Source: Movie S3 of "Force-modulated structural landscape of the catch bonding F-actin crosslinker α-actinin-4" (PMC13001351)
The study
The authors use cryo-EM, binding assays and simulations to examine how ACTN4 engages actin filaments (F-actin), and build an assay in which myosin motors act on filaments on cryo-EM grids.

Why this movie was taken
It is a light-microscopy test of that assay with crosslinker present. There are no cells, only purified proteins. Myosin Va motors are anchored to a carbon film with 4 µm round holes spaced 2 µm apart; F-actin, then wild-type ACTN4, are added. Yellow: F-actin (Alexa Fluor 568 phalloidin). Magenta: wild-type human ACTN4-Halo (Janelia Fluor 646; spelled "ACNT4" in the label). Left panel: no ATP (motor preparation treated with apyrase). Right panel: 2 mM ATP, the motors' fuel. These are separate specimens. Epifluorescence time-lapse; the printed clocks differ: left 0 to 119 s, right 0 to 238 s, so the right panel covers twice the time in the same playback. Scale bars 5 µm.

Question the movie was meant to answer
How are F-actin and ACTN4 arranged over the film and holes, and how do they behave over time, without and with ATP?

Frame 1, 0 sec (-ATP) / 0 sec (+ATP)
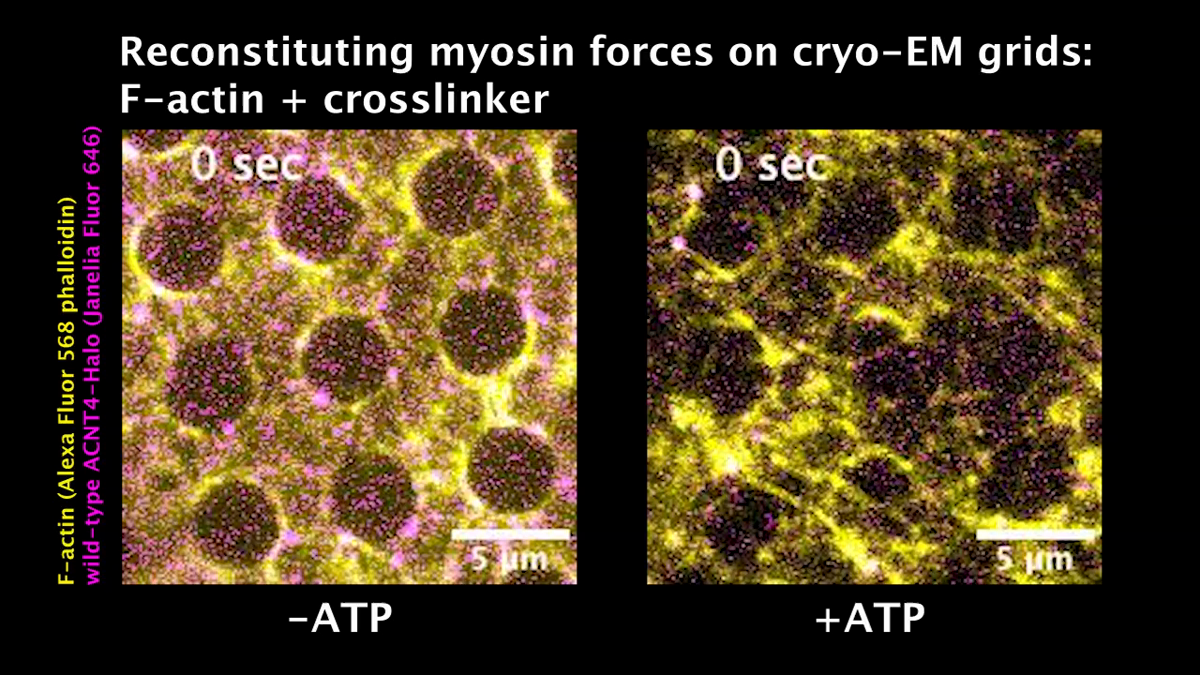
This is a minimal contractile system of motor, track and crosslinker. Myosin Va anchored to the carbon film grips F-actin. Without ATP, its heads should stay locked to actin in rigor; with ATP, they cycle and push filaments along, while segments spanning a hole have no motors beneath them and can be pulled from the edges. ACTN4 is an antiparallel dimer with an actin-binding domain at each end, so it can tie filaments together and transmit or resist motor force. The test is whether this crosslinked actin stays put without ATP and moves with it.

At the start, the two specimens already differ. Without ATP, F-actin coats the film fairly continuously and is enriched along many hole rims, with ACTN4 spread over the same film and in scattered puncta, as expected if rigor motors hold filaments where they landed. With ATP, F-actin is gathered into patches and bundles, some curving along rims, separated by depleted film; ACTN4 signal is sparser, with a few bright foci on actin-rich strands. Motors probably reorganised this network before recording began, but uneven loading could also explain it. The holes look mostly empty, although sparse single filaments could be lost in the noise, and one frame cannot show motion.

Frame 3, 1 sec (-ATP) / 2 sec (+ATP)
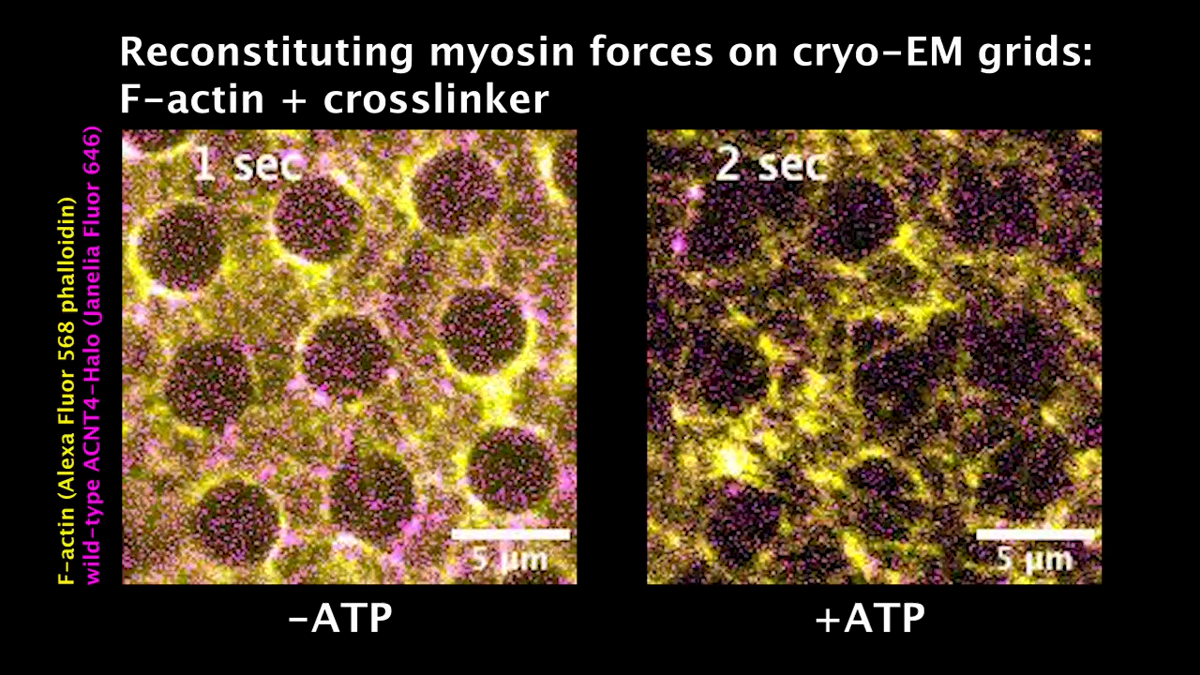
With ATP, the myosin Va motors are remodelling the actin network within 2 seconds, which supports the idea that they were already at work before recording began. The F-actin arc along the central hole's rim is lost from its place, and a straighter strand now lies beside that hole. A dense patch between the upper holes has thinned into strands, and a long bundle lower in the field keeps only a short segment. Cycling heads are probably sliding, bending and pulling apart bundles, although loosely held strands swinging or leaving focus could contribute. At this interval, individual strands cannot be traced confidently. Some dense patches barely move, perhaps where crosslinks or opposing motors balance the pull.

Without ATP, F-actin keeps the same rim arcs and film coverage over 1 second, as rigor attachment predicts. The brighter ACTN4 puncta also stay where they were, and the speckle that differs between them is camera noise, so nothing here shows mobile ACTN4.

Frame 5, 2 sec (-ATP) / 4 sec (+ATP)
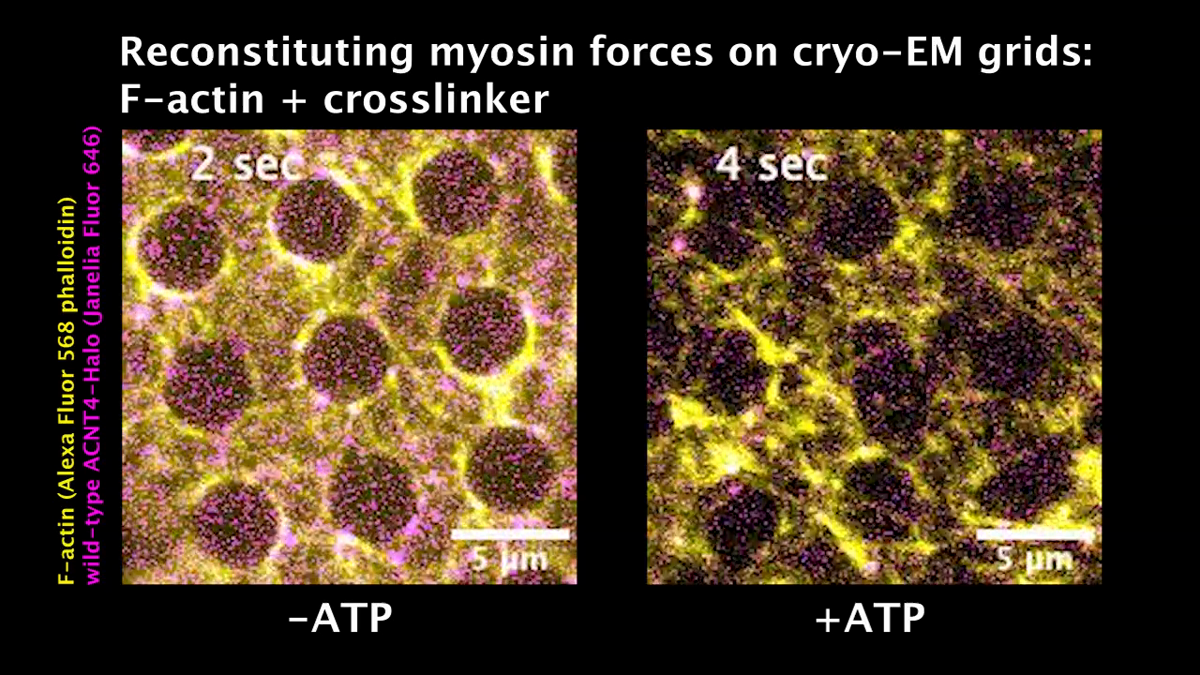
With ATP, the motors keep rearranging the actin network, and F-actin now gathers in some places as it leaves others. The strand above the central hole has broken up or moved away. Meanwhile a bundle beside the left-hand hole is longer and more continuous, and F-actin has appeared along the lower rim of the lower-right hole. Myosin Va typically glides actin at a few tenths of a micrometre per second, so 2 seconds allows roughly a micrometre of travel. The larger changes probably also involve bundles swinging, bending or moving in and out of focus.

The bundle low in the field is long again, so its earlier shortening was probably not permanent breakage. Its lower tip carries ACTN4 signal in both frames, and the dense lower-left patch also persists, consistent with crosslinked actin holding together under load, though neither proves it.

Without ATP, the F-actin rim arcs stay put, as rigor attachment predicts.

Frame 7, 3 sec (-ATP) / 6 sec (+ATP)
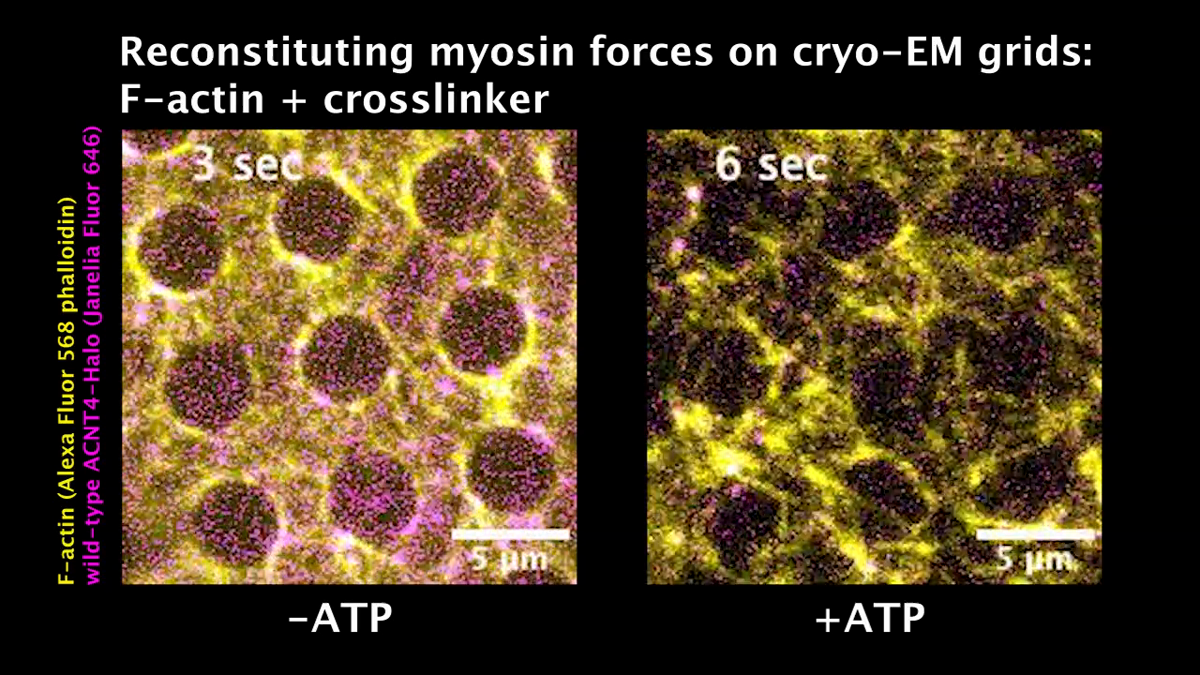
With ATP, the motors keep moving F-actin around ACTN4-rich spots that hardly shift. The strand along the upper rim of the lower central hole now continues around its right side as an arc, while the bundle beside the left-hand hole has thinned and broken up. A faint strand also appears between the central and right-hand holes. Cycling myosin Va probably slides or bends strands until they reach a rim, where the motor-bearing film ends, although a strand coming into focus could look similar.

By contrast, the ACTN4-marked tip of the lower bundle, the bright core of the dense lower-left patch and the focus just below it all hold position over these 2 seconds. These may be crosslinked nodes where opposing motor pulls cancel, but ACTN4 aggregates stuck to the carbon would also stay still.

Without ATP, F-actin's rim arcs remain in place, so rigor still holds this network.

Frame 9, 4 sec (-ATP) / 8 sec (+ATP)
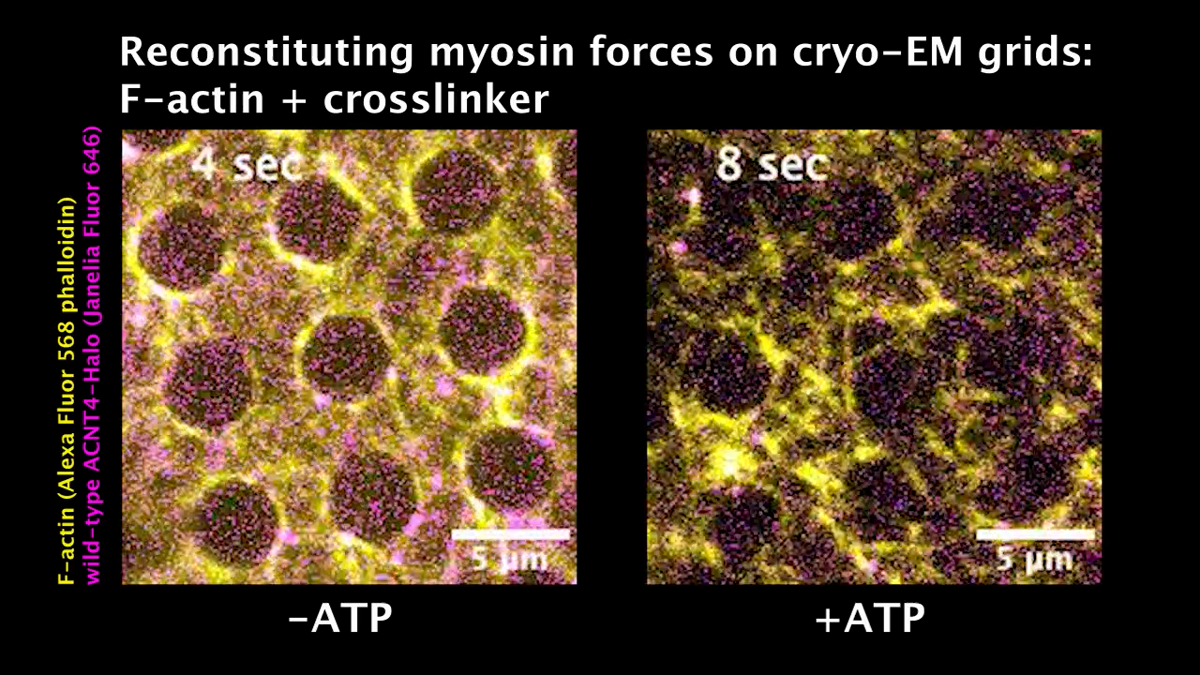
With ATP, the motors continue to turn over the network, and individual strands leave hole rims within seconds. The arc around the upper right of the lower central hole has gone within 2 seconds, and the F-actin along the upper-left rim of the lower-right hole has largely cleared. Yet the rims as a set remain about 1.5 times brighter than the average field over these seconds, so rims probably do catch F-actin, but by constant exchange of strands rather than by holding each one. Elsewhere, F-actin above the central hole has drawn into a sharper, forked strand, the bundle beside the left-hand hole is continuous again, and a thin strand now follows the central hole's left rim. Sliding combined with ACTN4 bundling could produce this, although a focus change could also sharpen strands.

The dense lower-left core and the ACTN4-bearing tip of the lower bundle persist while the F-actin around them changes, so they remain candidates for anchored nodes.

Without ATP, F-actin keeps its main rim arcs, and small brightness differences give no clear sign of transport.

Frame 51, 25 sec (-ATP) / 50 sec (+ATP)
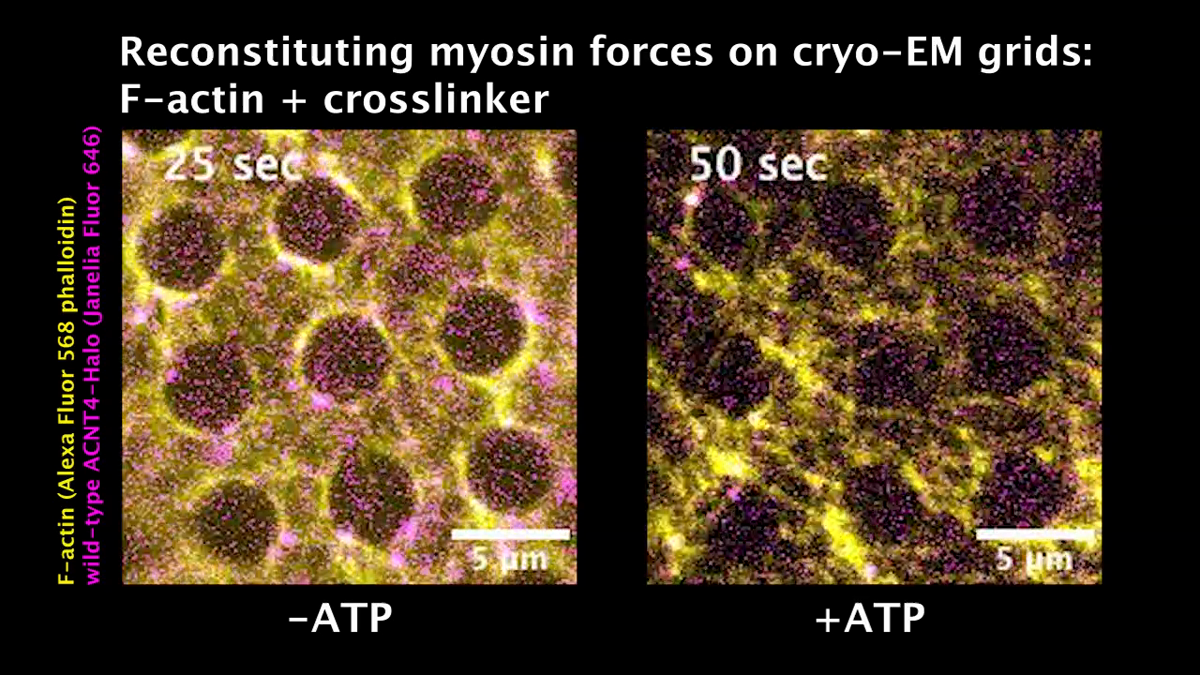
With ATP, the system looks like a restless network held at a few lasting sites: the motors have replaced many strands over 42 seconds without collapsing the actin into one mass. The forked F-actin strand above the central hole is gone, leaving diffuse patches. By contrast, the bundle along the left side of the lower central hole is thicker, with ACTN4 still near its lower end. Motors probably deliver filaments that ACTN4 captures there, although several bundles converging could look the same. The dense lower-left patch also persists, and its ACTN4 core has not moved relative to the holes. ACTN4 is not anchored everywhere, however: of the two foci beside the upper-left hole, the upper one stays put while the lower one has crept about 0.7 µm along the film, probably carried by actin that the motors are pulling.

Without ATP, rigor keeps the F-actin pattern recognisable after 21 seconds. Film patches brighten and dim in turn roughly every 10 seconds, by 5 to 15%, without the actin pattern changing. That rhythm suits uneven lighting or a flexing film better than filaments coming and going, and it can explain the slightly dimmer arc around the lower-left hole. ACTN4 puncta, including one below the central hole, remain in place.

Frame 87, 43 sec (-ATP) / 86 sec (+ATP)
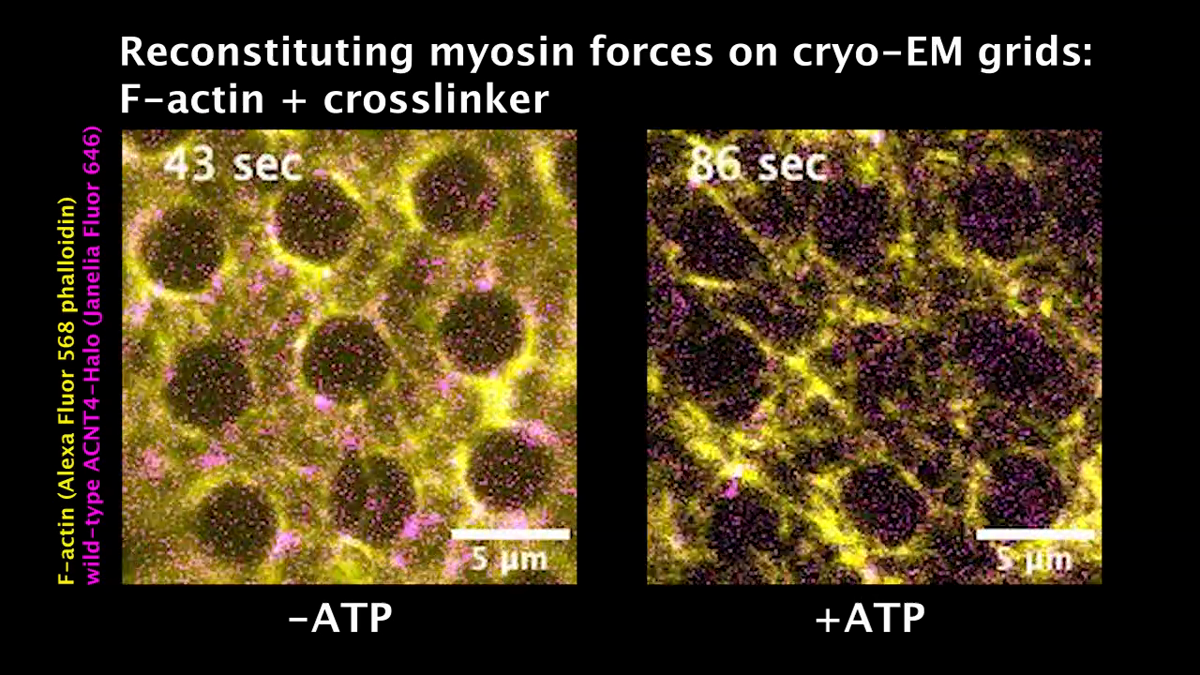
With ATP, myosin Va has turned a patchy actin network into one with more straight strands, suggesting that connected bundles are now being pulled taut without settling. F-actin forms a line across the edge of the upper-left hole, and the bundle beside the left-hand hole cuts across that hole's margin. This updates my first impression that the holes were mostly empty: these segments are probably suspended, with motors on the surrounding film pulling their ends, although a straight strand alone does not prove tension.

The broad dense patch at the lower left has drawn into a diagonal bundle that ends on the fixed ACTN4 core, with thinner strands continuing toward the lower bundle. Other ACTN4 is now clearly on the move. The focus that was creeping from the upper-left hole has travelled a further 1.3 µm toward the left-hand hole, at roughly 40 nm/s, and its upper neighbour shifted about 0.5 µm the opposite way between 66 and 80 seconds. Motors probably drag them by bound actin, slowed by other attachments.

Without ATP, rigor keeps the actin arcs and ACTN4 puncta in place. F-actin between the right-hand and lower-right holes is about 15% brighter than at 25 seconds, but this is within the specimen's repeating brightness swings and does not show added filaments.

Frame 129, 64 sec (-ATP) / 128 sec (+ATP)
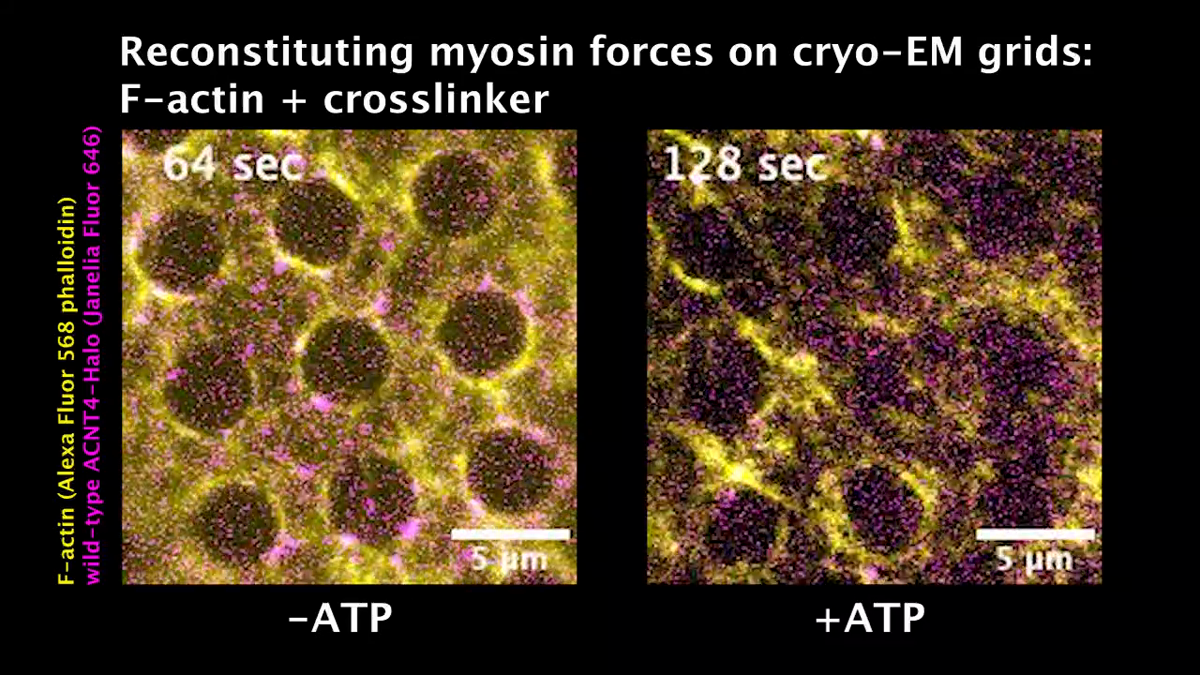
With ATP, the myosin-driven network carries ACTN4 as well as rearranging actin. The travelling ACTN4 focus has covered another 1.6 µm in 42 seconds, about 40 nm/s, and now lies at the edge of the left-hand hole. Little F-actin is resolved with it, so a few filaments too faint to see may be towing it. Myosin Va glides free actin at a few tenths of a micrometre per second, so its slow pace suggests drag or opposing motors.

F-actin has thinned around the lower-right hole within the last 10 or so seconds, and the thick bundle left of the lower central hole is sparser. Average F-actin over the field has hardly changed in that time, so this is probably local movement rather than bleaching. The lower-left junction keeps its ACTN4 and a diagonal F-actin bundle, and branches still meet beside the left-hand hole. The line over the upper-left hole is now faint, so that probable suspended span was not lasting.

Without ATP, the arcs at the central hole and the ACTN4 puncta remain. F-actin between the right-hand and lower-right holes has dimmed by about a fifth, another of the repeating swings that leave the pattern unchanged, so the rigor picture stands.

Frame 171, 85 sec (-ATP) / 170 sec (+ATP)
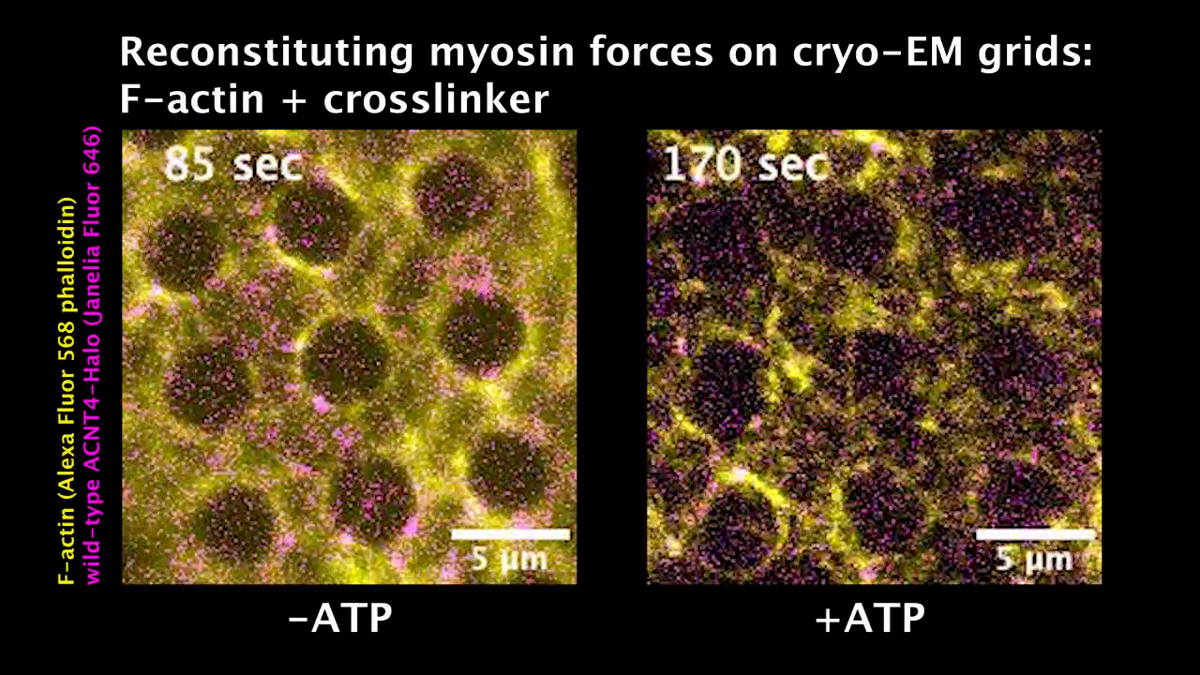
With ATP, myosin Va redistributes F-actin while one site stays anchored. The broad F-actin beside the lower-left junction has roughly halved, falling most sharply at about 135 to 145 seconds, but the junction keeps its ACTN4 core, which has not moved relative to the holes. The remaining F-actin runs from that core as an arc around the lower-left hole's upper and right rim, and this arc has grown brighter through the interval, so a rim next to an anchor can hold F-actin for tens of seconds. A companion ACTN4 focus below the core jumped almost 1 µm between 162 and 164 seconds. Such an abrupt step suggests that a strand slipped or an attachment released, though the break itself is not visible. The travelling ACTN4 focus has nearly stopped at the left-hand hole's rim.

Elsewhere, F-actin returned around the lower-right hole, briefly outlining its rim, then spread more diffusely. The actin node beside the left-hand hole persists with only a weak ACTN4 spot, so motor attachment or entanglement may help hold it.

Without ATP, the arc beneath the upper-central hole and the ACTN4 punctum below the central hole stay put, while the right-hand hole's arc is fainter. Actin below that hole remains dim, and no filament transport is evident.

